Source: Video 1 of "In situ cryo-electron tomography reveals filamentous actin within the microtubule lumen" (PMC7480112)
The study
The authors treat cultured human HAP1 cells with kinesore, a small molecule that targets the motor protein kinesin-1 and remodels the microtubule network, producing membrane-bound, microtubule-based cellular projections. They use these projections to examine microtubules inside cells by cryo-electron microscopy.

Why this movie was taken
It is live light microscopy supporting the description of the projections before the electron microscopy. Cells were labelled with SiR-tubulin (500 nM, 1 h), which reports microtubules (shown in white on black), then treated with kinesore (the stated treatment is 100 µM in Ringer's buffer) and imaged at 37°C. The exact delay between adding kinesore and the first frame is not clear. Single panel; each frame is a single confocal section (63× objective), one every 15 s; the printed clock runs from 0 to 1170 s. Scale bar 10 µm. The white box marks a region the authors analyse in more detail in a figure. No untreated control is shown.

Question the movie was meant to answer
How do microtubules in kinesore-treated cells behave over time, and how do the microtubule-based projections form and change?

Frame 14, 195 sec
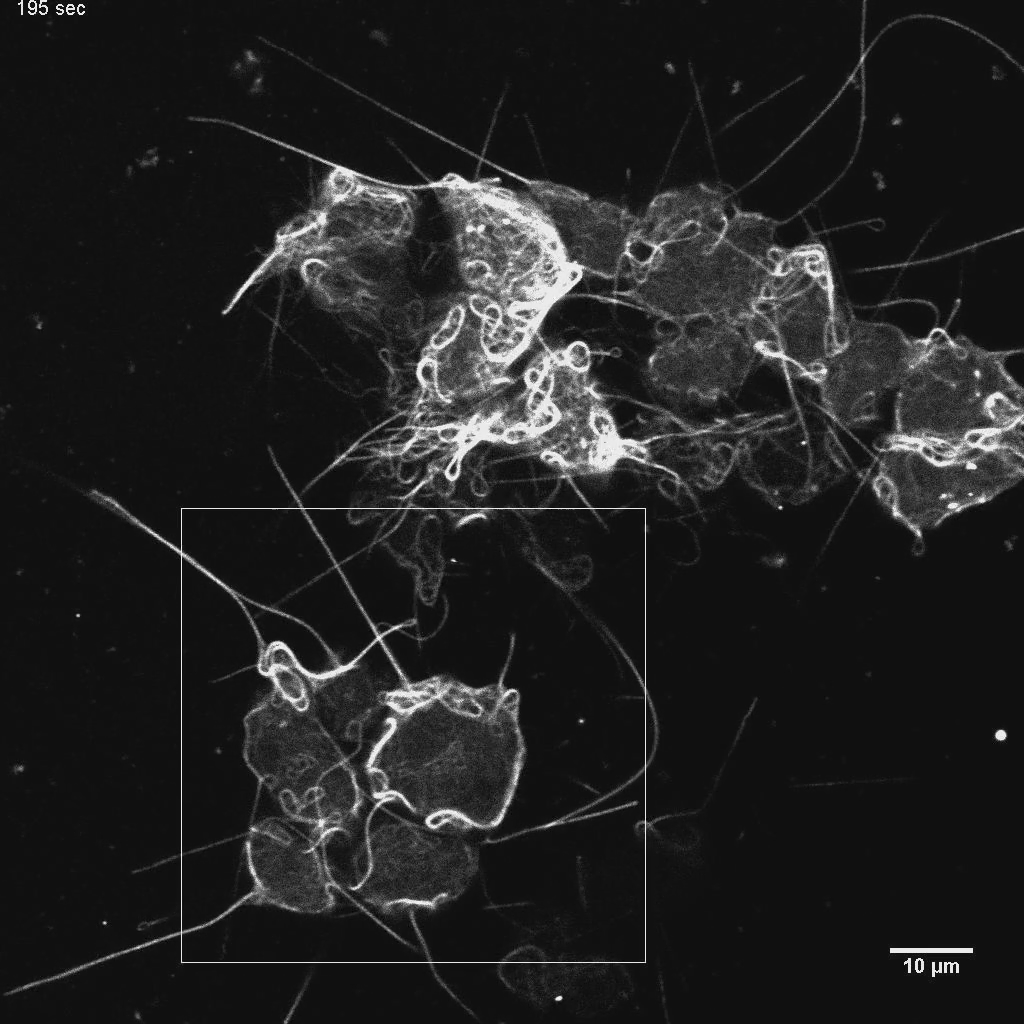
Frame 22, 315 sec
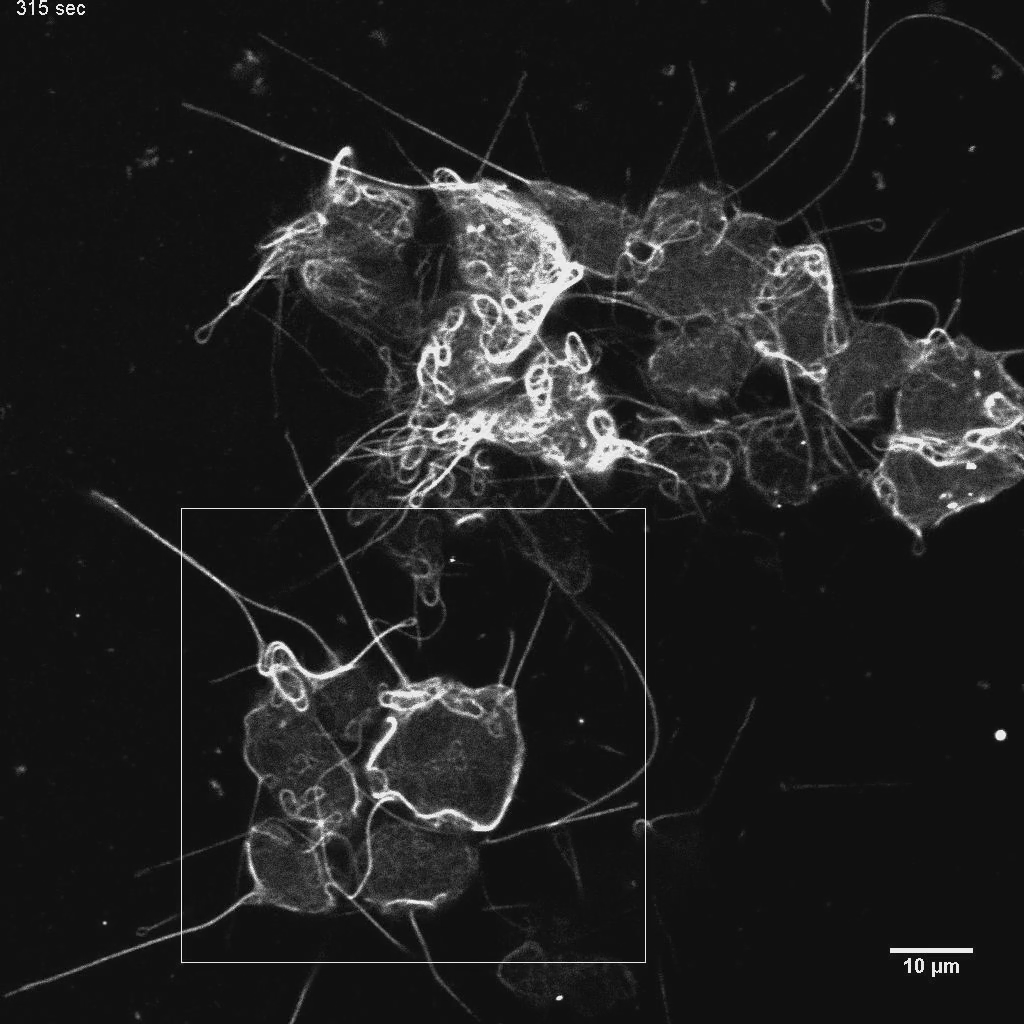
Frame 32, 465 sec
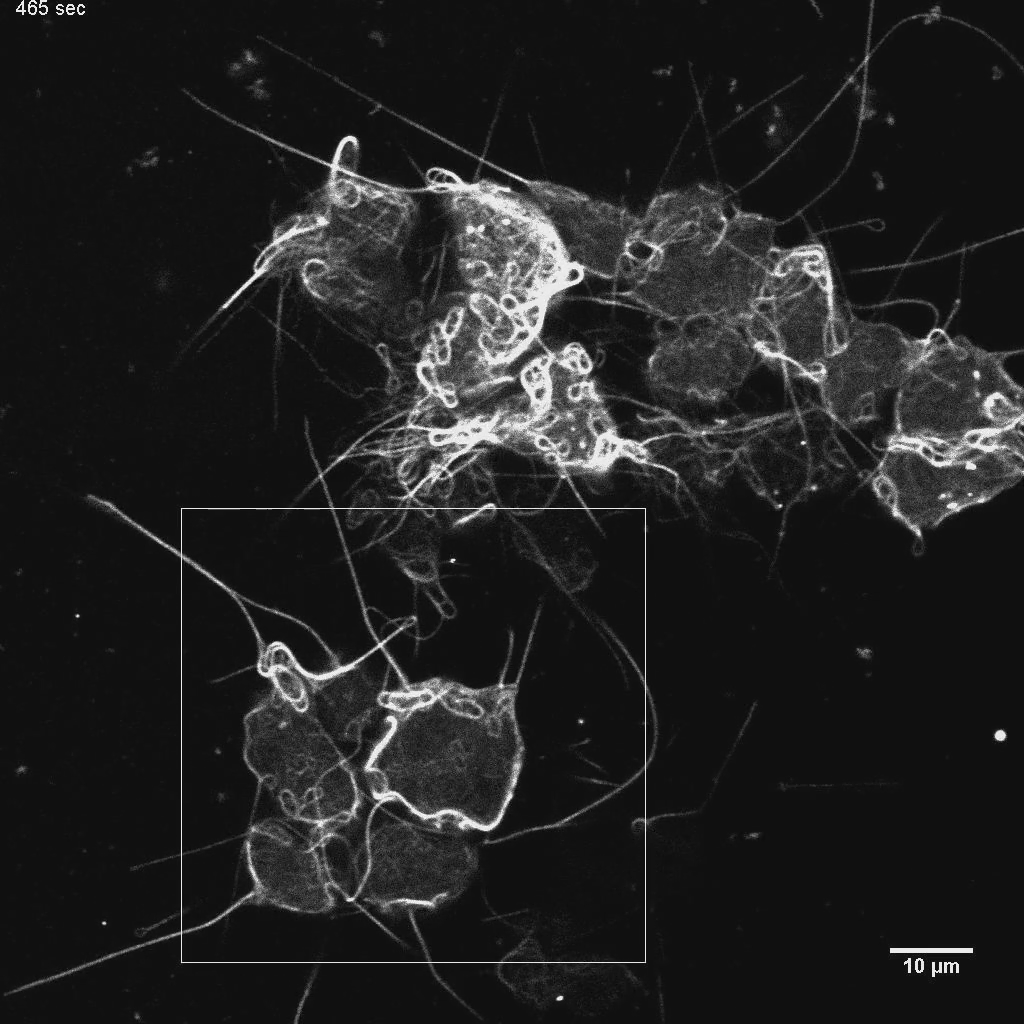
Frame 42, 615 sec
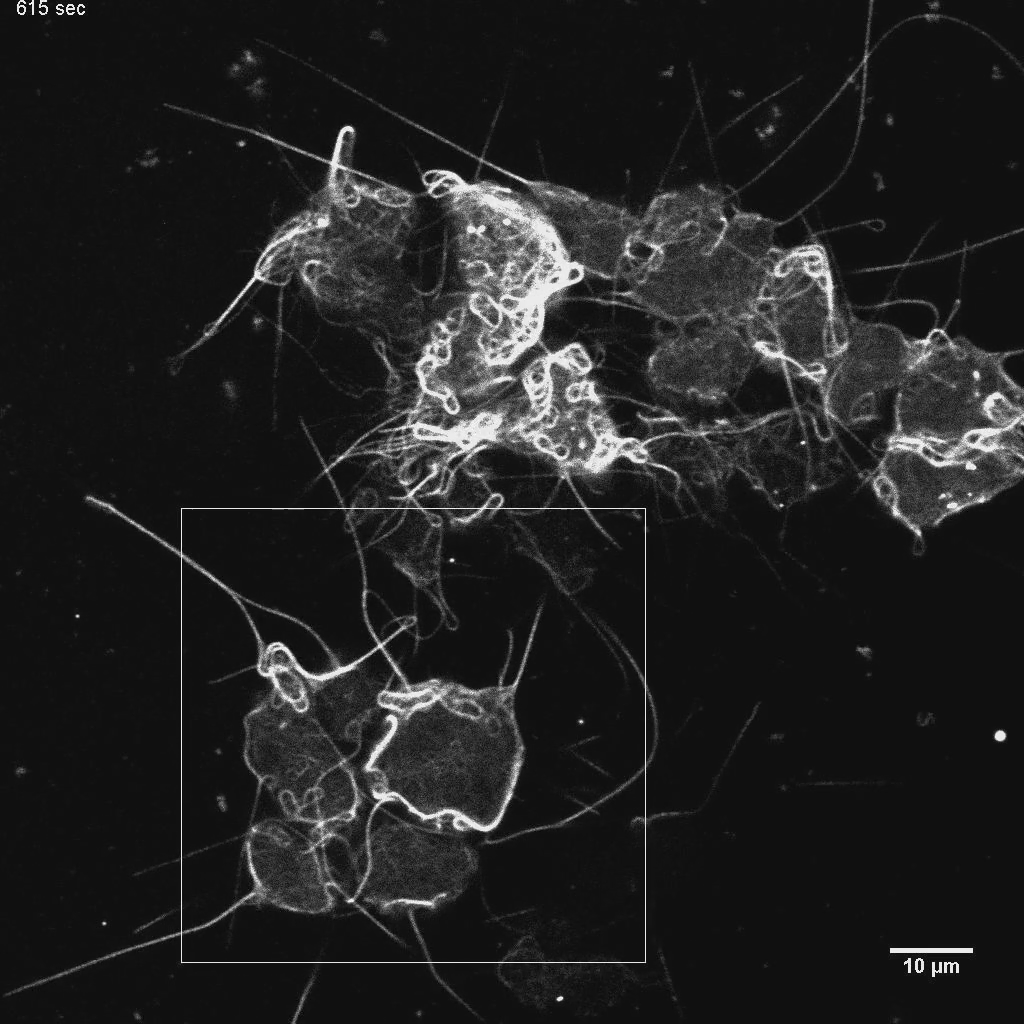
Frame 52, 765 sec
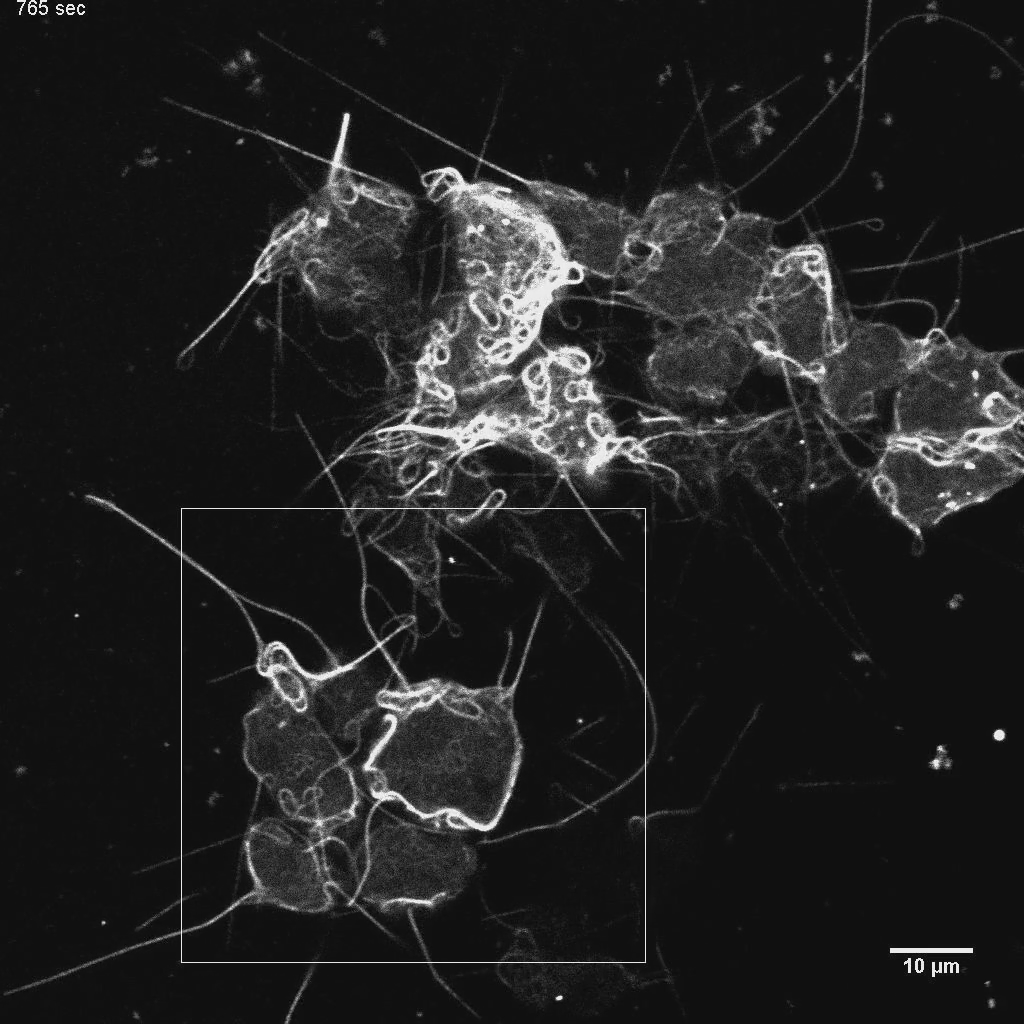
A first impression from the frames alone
A coiled bundle sits in a bud for about 14 minutes, becomes a cone with repeated crossings, then releases a loop-tipped hairpin. Seen: a small loop bulges at this site by about frames 16-20, folds into a crossed cage, leans outward and tapers (frames 69-75), and a thin hairpin emerges by frame 78. In frames 73-78 the cone shows rung-like crossings, as a helix or stacked loops in a tapering pocket would. Inference: the bundle is stored as a coil and paid out through a narrowing membrane neck, like a loaded spring with an escape threshold. The notes describe the loading as lasting minutes, but the bud is visible for most of the movie.

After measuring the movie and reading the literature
A bulge of looped microtubules sprouts a hairpin
At one site on one drug-treated cell, loops of microtubule bundle piled up in a surface bulge for about a quarter of an hour, the bulge became a cone, and one thin loop then emerged slowly from its tip while the pile stayed in place.

What drives this event, whether the crossings form a helix, and what feeds the hairpin are all untested: the movie has one optical section, one label, no untreated control and no perturbation. The full sequence was seen at 1 of 4 hand-picked extension sites.

Kinesore makes HAP1 microtubules bundle, loop and leave the cell as thin projections. On top of the bright upper cell, a bulge appears by frames 8-10 beside a bundle running to the neighbouring cell and becomes an arch with an inner ring. Its tip stalls at 3.6-3.8 µm for about eight minutes. A second loop, missed in the still frames, rises at frames 56-63, slides over the bulge and merges with its cap at frames 64-66. Then the bulge sharpens into a laddered cone, and from frame 72 a thin loop moves out of the tip. At least part of the ladder therefore comes from loops that arrived separately.

Was the coil paid out like a spring? The rungs stay in place as the hairpin grows. The cone loses 0-9.2k units, depending on mask, while the hairpin gains 15.7-20.6k. This speaks against full unwinding but allows part. I looked for the alternative, supply through the base, and did not find it: base and flank stay flat, while the neighbouring bundle dims from 89 to 79. The apparent split of the cap is also uncertain, because the remaining cap brightens again.

Speed decides little. The hairpin advances at about 0.04 µm/s. The same tracker reproduces the authors' event 1 at 0.15-0.19 µm/s, but a third site starts at 0.042 µm/s, so slow exit is not special to this one.

Rings or arches preceded extension at 4 of 4 sites, a count biased by choice. At upper left a ring stays in a tapered base under a thick hairpin. In event 1 the arch itself appears to become the hairpin. Leaving the store behind is thus not general.

The paper reports loop extrusion and reinforcement by later loops, using the boxed region. Figs. 1, 2, 3 and S2 show no loop stack. Coiled bundles under membrane confinement are known from platelets and proplatelets. The first kinesore paper could not be found and may contain similar buds.

My verdict is one clear, slow variant of a reported process. Fast volume imaging with a membrane marker would separate peeling, feeding and unwinding.

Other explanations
(1) Loaded spring: a stored coil unwinds through a narrowing neck (about 15%). For: 8 min stall then acceleration; figure-eight outline at frames 76-78; part-unwinding of up to half the hairpin signal is allowed by one mask. Against: about 4 times slower than event 1, whose arch was visible only about 75 s (frames 9-14); rungs persist. The speed comparison is weak: an inner ring was also present at event 1 from frame 1, and site A starts at 0.042 µm/s (frames 19-22), so 0.04 µm/s is not unusual.
(2) Unrelated loops overlapping in one section (about 10%). For: loops arrived separately. Against: they move and taper together for minutes.
(3) Material from another plane or the neighbouring bundle, including a hairpin tilting in (about 10%). For: the left bundle dims from 89 to 79. Against: the tip moves outward continuously from inside the cap from frame 72.
(4) Growth at microtubule ends: unlikely, since the leading edge is a closed loop.
(5) Drift or bleaching: rejected.

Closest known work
Nearest opened: PMC7480112, the source: same movie, loop extrusion and later addition of loops. Left as new: one example of loops stacking for minutes in a pocket, a laddered cone, and a slow exit from its tip.
Randall et al. 2017 (first kinesore paper), cited there for looping, bundling and loop extrusion in HeLa cells: not found in searches, so unread; it may show similar buds.
PMC5860797 (passages opened): platelet marginal band coiling out of plane under membrane confinement; a closed ring, no hairpin release.
PMC6194603 (passages opened): proplatelet bundles slide, coil at the tip and re-enter the shaft; no stack followed by release.
PMC11285727 (passages opened): review of motor and tension models of that coiling.
PMC7680900 (passages opened): fascin-actin bundles in vesicles; different filament, no motor.
PMC4739764 (passages opened): kinesin-1 sliding pushes microtubules against the membrane in fly neurons; no coils.

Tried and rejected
Rejected: drift, bleaching, saturation, repeated frames.
Against my own reading: base and flank signal show no supply; the cap peak recovers after frame 72; one mask allows half the hairpin to come from the cone; the left bundle dims; event 1 does not leave its arch behind.
Withdrawn from my first draft: that most of the hairpin was probably fed through the base, and that slow release by itself refutes a spring, since site A extends at a similar initial speed.
Unusable: trackers at site B and the lower-left spike jumped between neighbouring strands, so no rates are quoted. A guessed article number was a different paper.

